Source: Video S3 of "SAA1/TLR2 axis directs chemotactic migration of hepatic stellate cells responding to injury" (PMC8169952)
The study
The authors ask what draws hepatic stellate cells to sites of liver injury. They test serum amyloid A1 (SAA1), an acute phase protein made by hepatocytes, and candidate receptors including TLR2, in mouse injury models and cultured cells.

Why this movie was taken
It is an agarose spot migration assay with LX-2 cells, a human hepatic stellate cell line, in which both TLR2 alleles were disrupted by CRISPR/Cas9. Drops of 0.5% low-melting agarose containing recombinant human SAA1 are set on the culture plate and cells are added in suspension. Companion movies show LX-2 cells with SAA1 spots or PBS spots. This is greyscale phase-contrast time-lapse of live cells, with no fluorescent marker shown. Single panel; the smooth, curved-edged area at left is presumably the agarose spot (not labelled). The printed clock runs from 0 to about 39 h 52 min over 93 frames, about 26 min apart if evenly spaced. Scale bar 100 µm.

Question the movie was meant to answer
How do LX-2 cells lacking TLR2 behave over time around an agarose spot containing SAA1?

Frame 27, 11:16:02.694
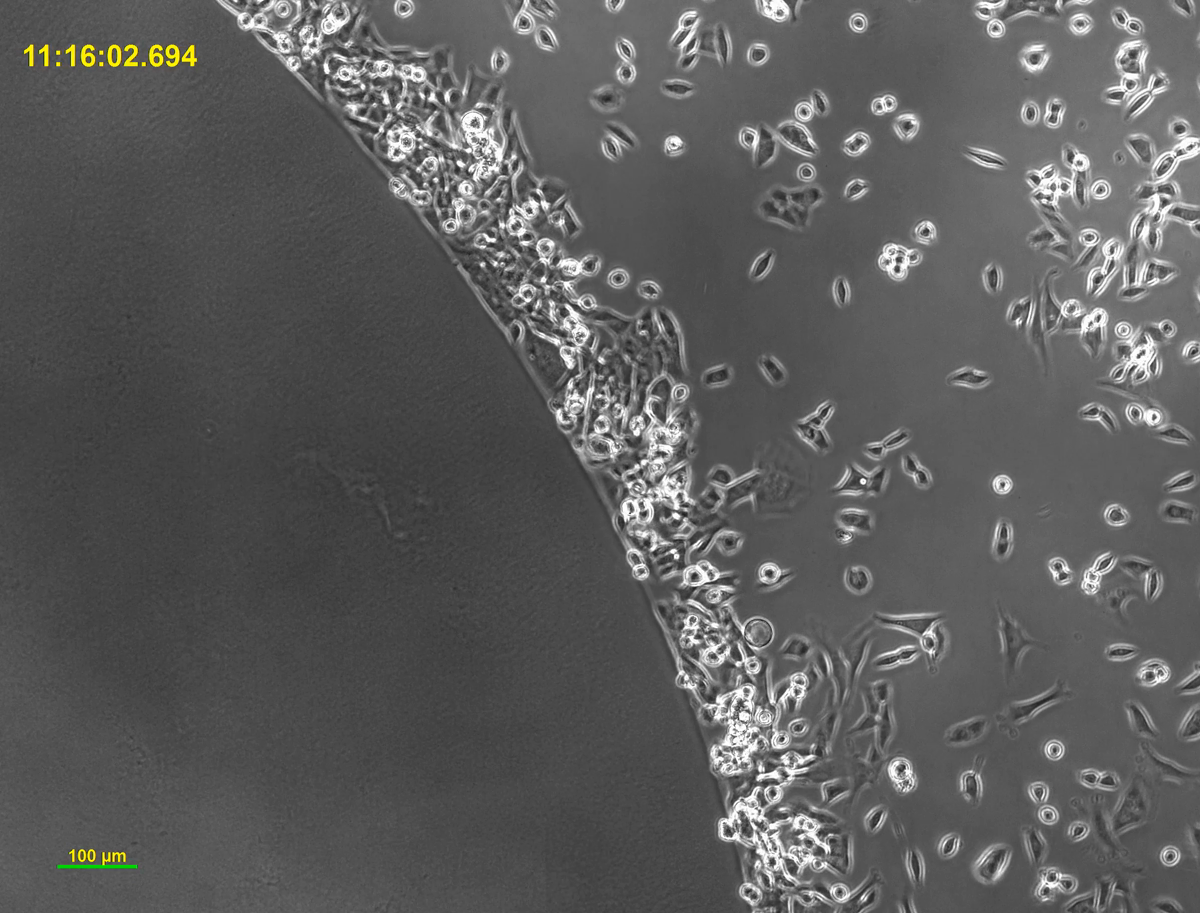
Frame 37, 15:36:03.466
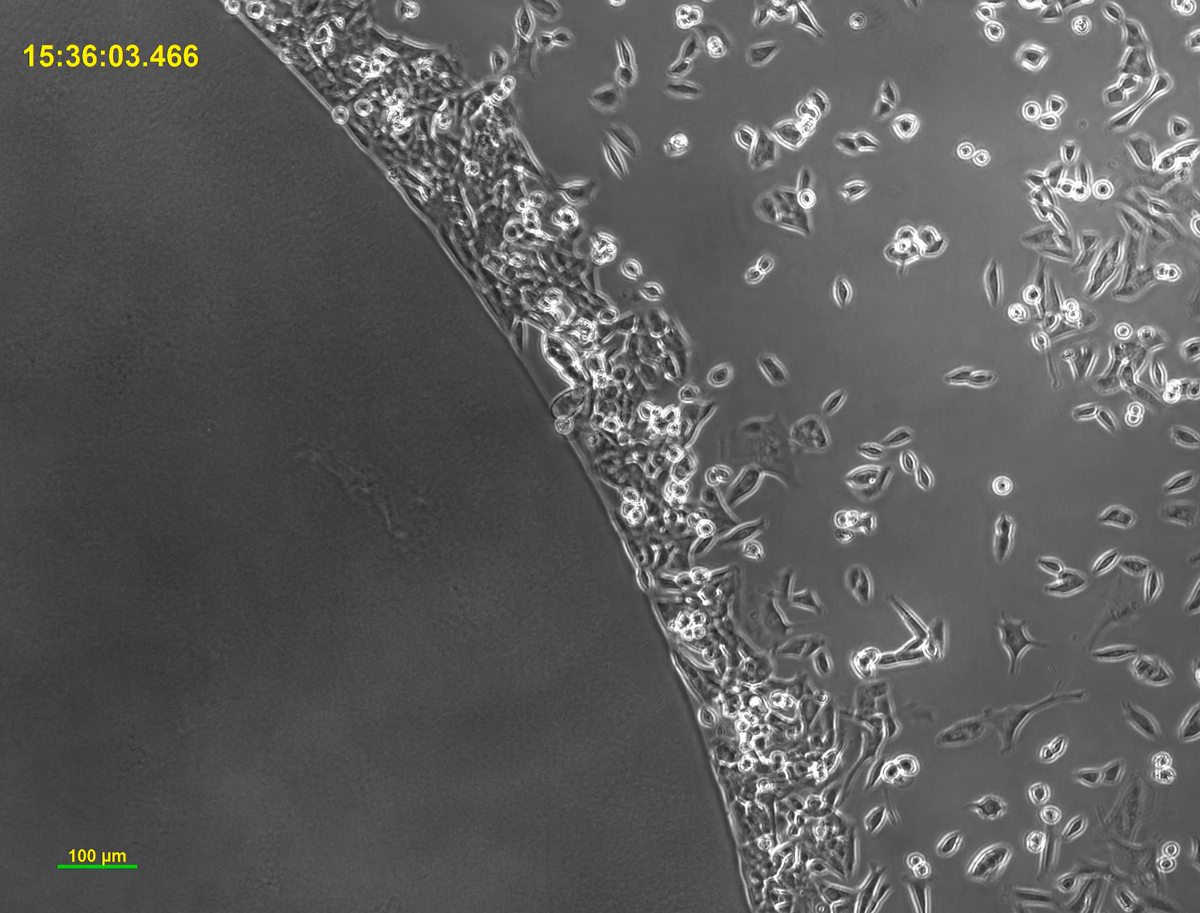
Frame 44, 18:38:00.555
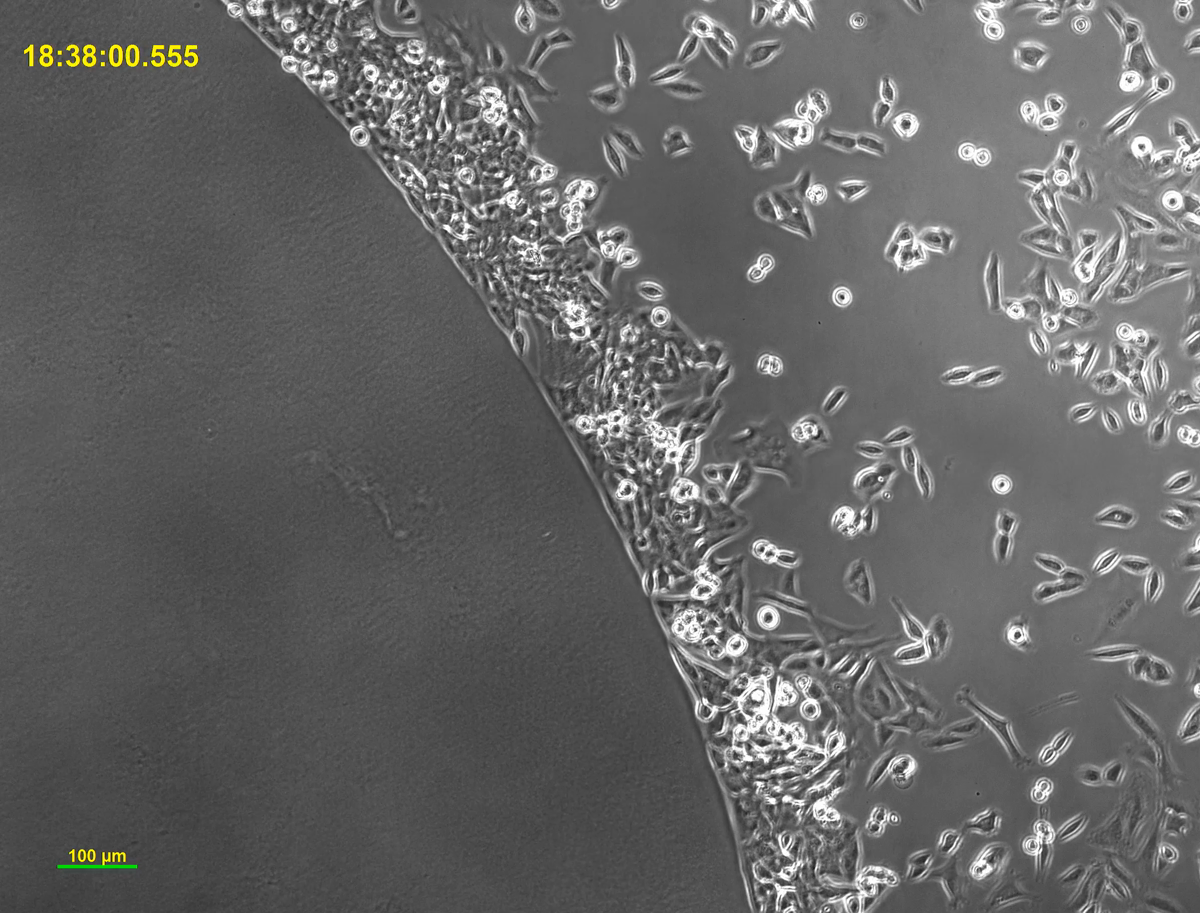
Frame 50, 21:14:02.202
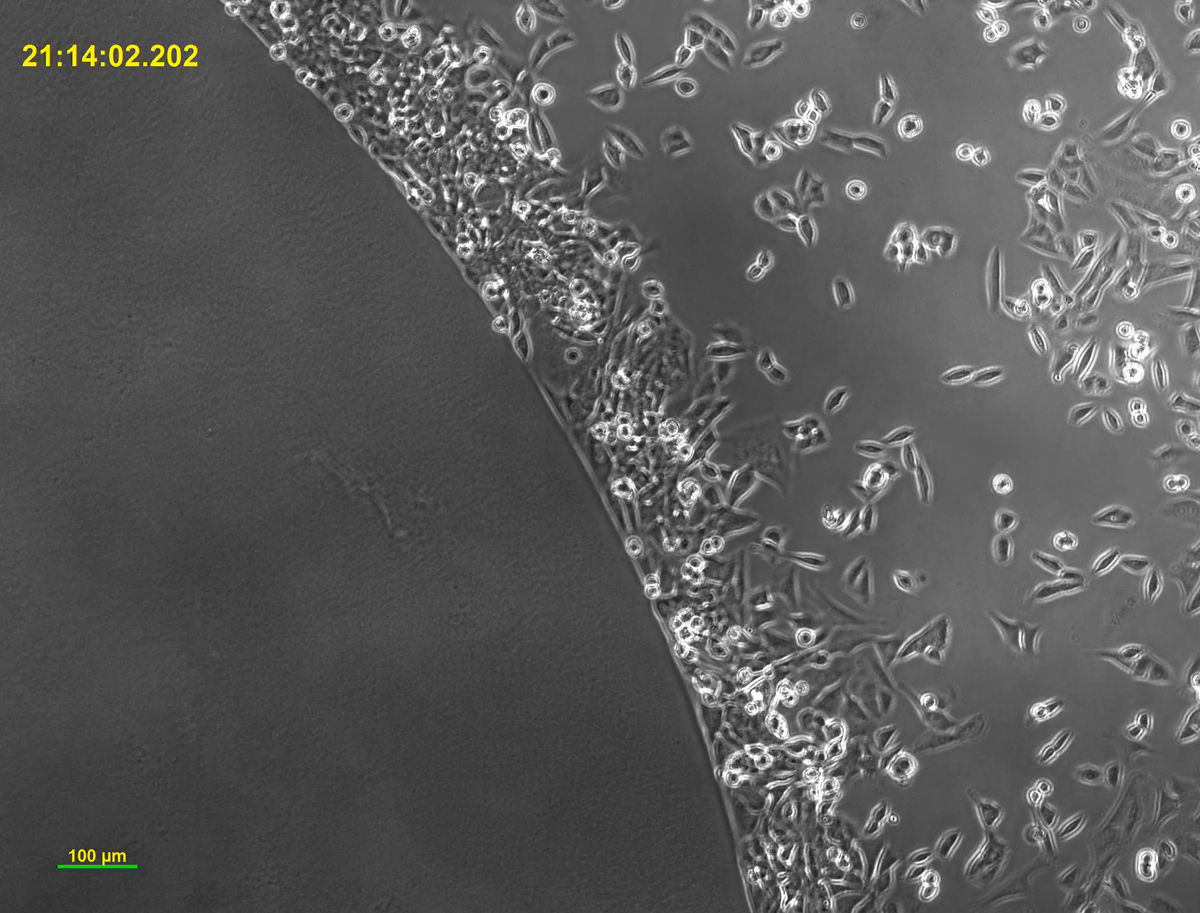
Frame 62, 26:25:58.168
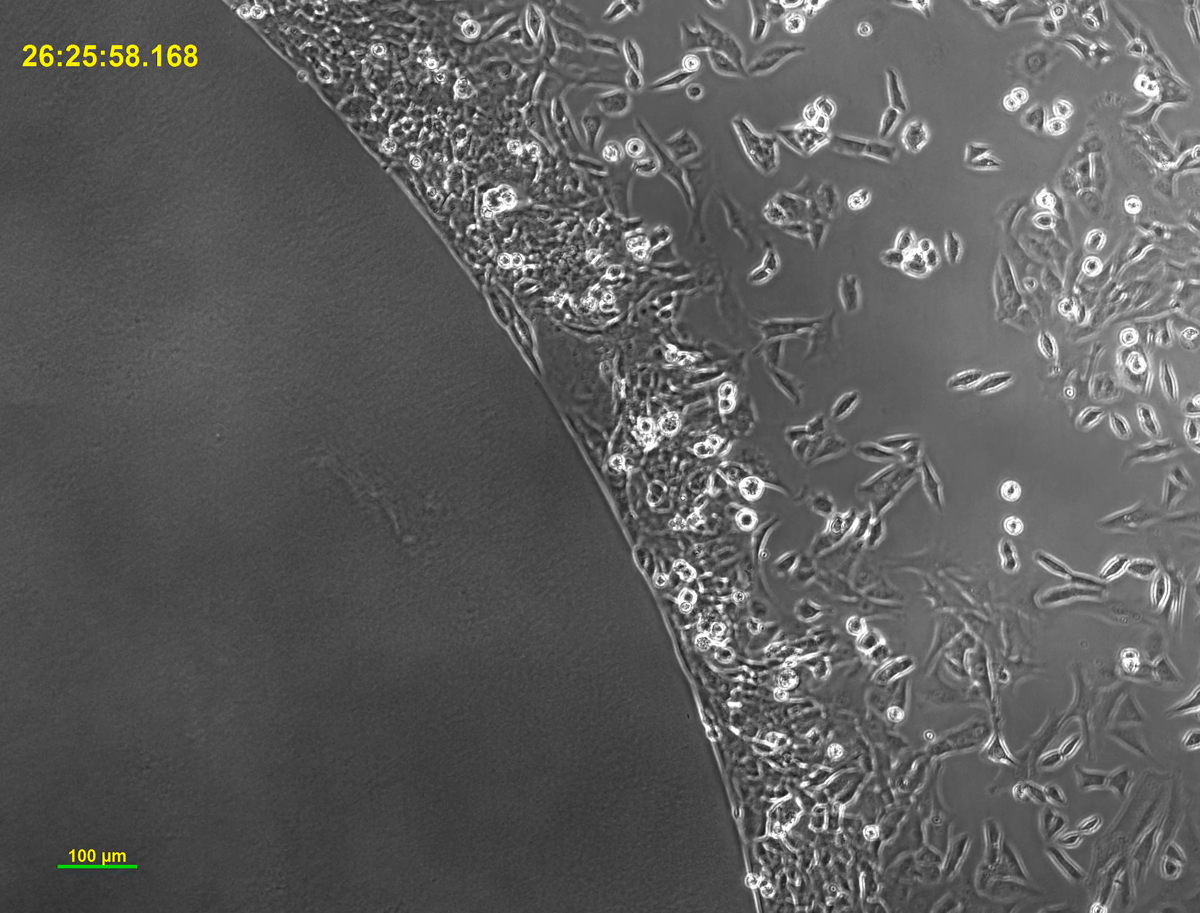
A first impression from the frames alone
Some isolated TLR2-null cells barely change position for about 20 hours, even through division. Seen: the spindle facing the upper rim elongates, rounds, becomes a pair and re-spreads, yet its centre stays at essentially the same point from 09:06 to 29:28 (by eye, within roughly one cell width). Nearby isolated cells behave similarly. Other cells do advance at the rim and in the lower sheet. Known: activated stellate cells are usually motile. Inference: outward spread may depend more on division, crowding and contact than on persistent single-cell crawling. This weakens the notes' claim that immobility cannot explain the empty spot: a low basal motility in this edited line, rather than lost SAA1 sensing, remains open.

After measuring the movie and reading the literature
Lone stellate cells mostly stay put, either genotype
Most isolated TLR2-lacking stellate cells on open plastic stayed near one spot for about 9 hours, some for 20 hours through division, but most parental cells in the two companion movies did so too, so their stillness is not evidence that losing TLR2 made them sluggish, although a modest difference cannot be excluded.

What was claimed. Isolated TLR2-null LX-2 cells near an SAA1 spot hardly move for about 20 hours, even through division. The reader inferred that a sluggish knockout line, rather than lost SAA1 sensing, might explain the empty spot.

What is missing. No untreated knockout, second attractant, second clone or rescue was filmed, and each condition is one field. Cause cannot be tested here.

What is seen. The stillness is real. The view is stable from frame 22 to 51, with one small corrected shift at frames 52-55. The named spindle divides at frames 34-37 and its daughters are still within about 18 um of the start at frame 64. Of 42 isolated knockout cells tracked for 8.7 hours, 37 moved 25 um or less; to 20 hours, 15 of 18, with most starts lost. In a blinded hand score 10 of 11 scorable knockout cells stayed.

Is it special to the knockout? Most parental cells also stayed: 7 of 11 with an SAA1 spot and 11 of 15 with a PBS spot. Knockout and parental PBS cells do not differ in any rank test from 2.2 to 20.4 hours. Parental SAA1 cells are often still on plastic while rim cells in that same movie stream under the agarose, so stillness outside does not predict an empty spot.

What goes against this. Parental SAA1 cells outran knockout cells at two of three 8.7-hour starts (15.0 against 7.9 um; 18.8 against 10.6 um) and at 20 hours (27.7 against 17.1 um), with uncorrected p values of 0.014-0.044. The knockout also has the highest stay fraction. A modest reduction in the knockout, or a mild SAA1 effect on distant parental cells, is therefore not excluded; greater density and broken tracks in the parental SAA1 movie could also produce it.

The paper. Figures 2, 4, 6, S2 and S3 give endpoint counts only. Knockout cells with SAA1 sit at the untreated parental level, not below it. I found no cell tracks.

Literature. The agarose-spot methods paper already found cells away from a spot slower than those under it, in PC-3 cells. What remains new is only the description of still LX-2 cells of both genotypes.

Verdict. A correct observation whose proposed meaning is not supported: stillness is common to all three movies. Whether division or contact drives spreading is unresolved. Low interest.

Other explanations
1. Edited line has modestly lower basal motility. About 10%. For: KO has the highest stay fraction (10/11) and 2.2 h displacement 6.2 against 7.0 um in WT+SAA1 (p 0.01). Against: no difference from WT+PBS in any rank test at 2.2, 4.3, 8.7 or 20.4 h; Fig. 4G puts KO+SAA1 at about the untreated WT level. Not excluded.
2. SAA1 raises motility of distant WT but not KO cells (chemokinesis). About 12%. For: WT+SAA1 exceeds KO at 8.7 h (two of three starts) and 20.4 h, and WT+PBS at one start (frame 31, p 0.003). Against: no difference between the two WT movies at the other starts (p 0.16, 0.36, 0.15), at 2.2 h (p 0.39) or 4.3 h (p 0.08, WT+SAA1 higher); WT+SAA1 is denser, so crowding and mislinking could give the same.
3. Drift or tracking artefact. Under 5%: stillness is visible by eye after registration.
4. Outward spread driven by division, crowding and contact, not crawling. Cannot tell. Near-rim tracks move more than distant ones in all three movies (20-24 against 7-9 um per 4.3 h), but only 13-19% of near-rim intervals survive.
These can coexist.

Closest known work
PMC5430824 (opened, passages read): the agarose spot method, which the source cites as Ahmed 2017. PC-3 cells tracked under and away from a CCL21 spot; cells under it moved further, faster and toward the centre, distant cells non-directionally (0.13 um/min path speed). Same: motile cells under the spot against less motile distant cells. Differs: cell type, attractant, no receptor knockout. Left as new: only that isolated LX-2 cells of both genotypes often stay within a cell length for 9 h in this assay.
PMC4050393 (opened, passages read): stellate cell wound closure and Boyden chamber; no match for tracking terms.
PMC4777566 (abstract only): SAA effects on stellate cells.
Searches 19, 21, 26 and 30 gave no direct match for LX-2 single-cell motility.

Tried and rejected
First tracking run returned nothing and was rewritten with a faster background filter. Whole-image phase correlation disagreed with the static agarose marks and was replaced by the median shift of detections. Automatic tracks lose more than half of isolated cells over 8.7 h, so a blinded hand score was added; 11 of 48 were unscorable, and one scorer who had seen the movies was not perfectly blind. Near-rim and under-agarose bins lose about 80% or more of intervals and are used only as a positive control. Rim distances use hand-read edges.

